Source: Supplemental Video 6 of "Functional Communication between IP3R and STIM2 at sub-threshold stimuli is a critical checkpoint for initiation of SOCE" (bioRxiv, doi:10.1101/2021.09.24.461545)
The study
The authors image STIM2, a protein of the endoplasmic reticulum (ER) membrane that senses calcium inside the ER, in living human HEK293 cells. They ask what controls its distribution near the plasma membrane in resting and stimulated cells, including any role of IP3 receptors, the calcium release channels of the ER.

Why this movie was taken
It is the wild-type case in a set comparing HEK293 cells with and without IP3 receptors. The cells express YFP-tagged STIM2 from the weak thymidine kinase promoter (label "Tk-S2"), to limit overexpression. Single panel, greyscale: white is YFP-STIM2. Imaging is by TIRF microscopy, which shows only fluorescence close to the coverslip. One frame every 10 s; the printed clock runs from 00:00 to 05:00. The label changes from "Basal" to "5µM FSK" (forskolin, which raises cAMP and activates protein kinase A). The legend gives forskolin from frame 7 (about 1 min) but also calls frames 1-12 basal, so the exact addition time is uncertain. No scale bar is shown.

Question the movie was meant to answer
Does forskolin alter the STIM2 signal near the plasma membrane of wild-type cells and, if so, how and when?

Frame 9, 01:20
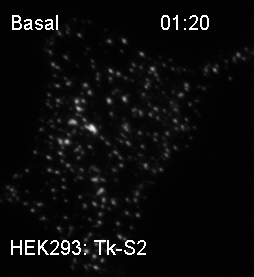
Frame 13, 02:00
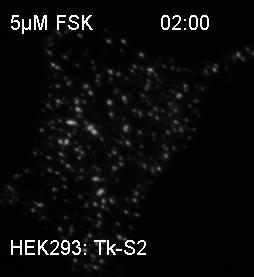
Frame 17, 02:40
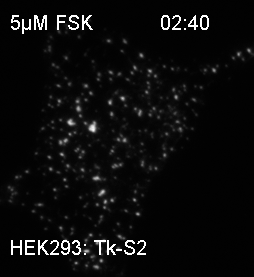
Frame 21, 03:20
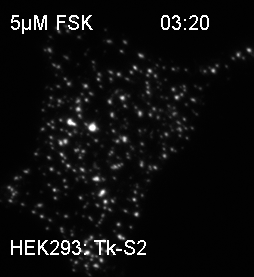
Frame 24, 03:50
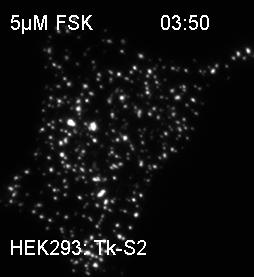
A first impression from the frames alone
STIM2 pattern jumps in one 10 s step, suggesting an unrecorded pause near drug addition. STIM2 clusters change gradually in nearly every interval, but between 02:20 and 02:30 many sites differ at once. Two central lobes become one brighter assembly with a small neighbour. A loose patch across the centre vanishes. A bead row and a close pair appear where there were no equivalents. Ten seconds of normal remodelling would not usually do this, and focus alone would not move sites. Either the ER reorganised abruptly across the cell, or recording was stopped here, perhaps to add forskolin, and the printed clock omits the gap. That would matter: the apparent delay of 30 s after the label, or 80-90 s after frame 7, would be unreliable.

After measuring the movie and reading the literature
Movie may skip about a minute after forskolin
Between two frames stamped 10 seconds apart, STIM2 clusters across one cell change as much as they normally do in about a minute, and one of five companion movies jumps at the same frame, so recorded time is probably missing and the forskolin delay printed on these two movies is unreliable.

What cannot be tested comes first: raw timestamps are not available, and a model with one sudden rearrangement fits the frame-to-frame correlations as well as a model with missing time. The change is also patchier across this cell than a plain six-frame gap (tile SD 0.40 against 0.26-0.34). Missing time is therefore my preferred reading, at about 75%, not a demonstration.

What is seen is firm. STIM2 clusters in this wild-type cell drift, merge and fade slowly. Between frames 15 and 16, stamped 02:20 and 02:30, correlation falls to 0.838; the other 29 steps stay at 0.955 or above, and 17 of 18 tiles have their worst step here. There is no stage shift, and blurred frames elsewhere cause no comparable fall. The site changes named by the first reader are visible.

The amount of change equals about a minute of ordinary cluster motion. Displacements match those over five or six basal frames, and neighbours move together as expected for that interval. Skipping six frames elsewhere in this movie created a comparable outlier in 19 of 19 trials.

One of five other movies repeats it. In the IP3R1-rescue movie the same step, 15 to 16, is the worst of 30, worth only two to three frames, with an 18.6% brightness jump. There two further measures, cluster survival and a wider boundary test, do not single it out. The IP3R-null, knock-in forskolin and carbachol movies have no outlier there, although a six-frame gap would have been detected in every simulated trial. One movie was untestable.

The rival is a real, sudden response to forskolin. It would have to imitate ordinary elapsed time in two cells and be absent from the knock-in cell. With one movie per genotype, dependence on IP3 receptors cannot be judged. The cause of a gap, whether pausing to add drug, refocusing, deleting frames or joining stacks, is untested.

The consequence is narrow. In this movie brightness turns upward in the same step. If about a minute is missing, the onset lies within it, some 20-90 s after the label instead of 30 s. Fig. 6C shows about 60-70 s, with forskolin at 60 s, while the movie labels it at 120 s and its legend gives two times. The passages read mention no pause. That forskolin raises the signal is unaffected; latency or mobility measured across this step in Videos 6 and 8 is unsafe.

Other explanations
A. Sudden forskolin-triggered rearrangement of clusters within 10 s, about 18%. For: equal model fit; excess unevenness of the change here; occurs at the brightness upturn in WT and rescue, not TKO. Against: 0 of 1 knock-in forskolin movies shows it although brightness and clusters rise there; size imitates ordinary elapsed time in 2 of 2 cells. B. Both: a shorter gap with a real response inside it; not separable from A or the gap alone. C. Mechanical jolt from adding fluid, about 5%: no rigid shift, sites merge and appear, no excess neighbour coherence (0.256 here, 0.026 in Video 8); a mild non-uniform distortion is not fully excluded. D. Focus or display scaling, about 2%: larger focus changes leave correlation high.

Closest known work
Nearest opened: the source preprint 10.1101/2021.09.24.461545, same cells and drug, reports a gradual rise and immobilisation of STIM2; it has no jump or gap. PMC9405863 (opened), review by the same group: STIM2 immobilised by local ER calcium loss; same biology, no abrupt step. Not opened, abstracts only: PMC5686115 and PMC8302619 (mobile and immobile IP3 receptors). The presumed published version was not available, so it may correct the timing. Left as new: only a timing warning for Videos 6 and 8.

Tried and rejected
Directed-motion clock: known gaps were not recovered, so discarded. The 12->13 outliers in a check (main) and a check (TKO) vanished with labels cropped out. Background shows no illumination jump at the step. Bleaching cannot separate a dark pause from deleted frames because the rise starts in the same step. The clock-gap v step model comparison does not discriminate.

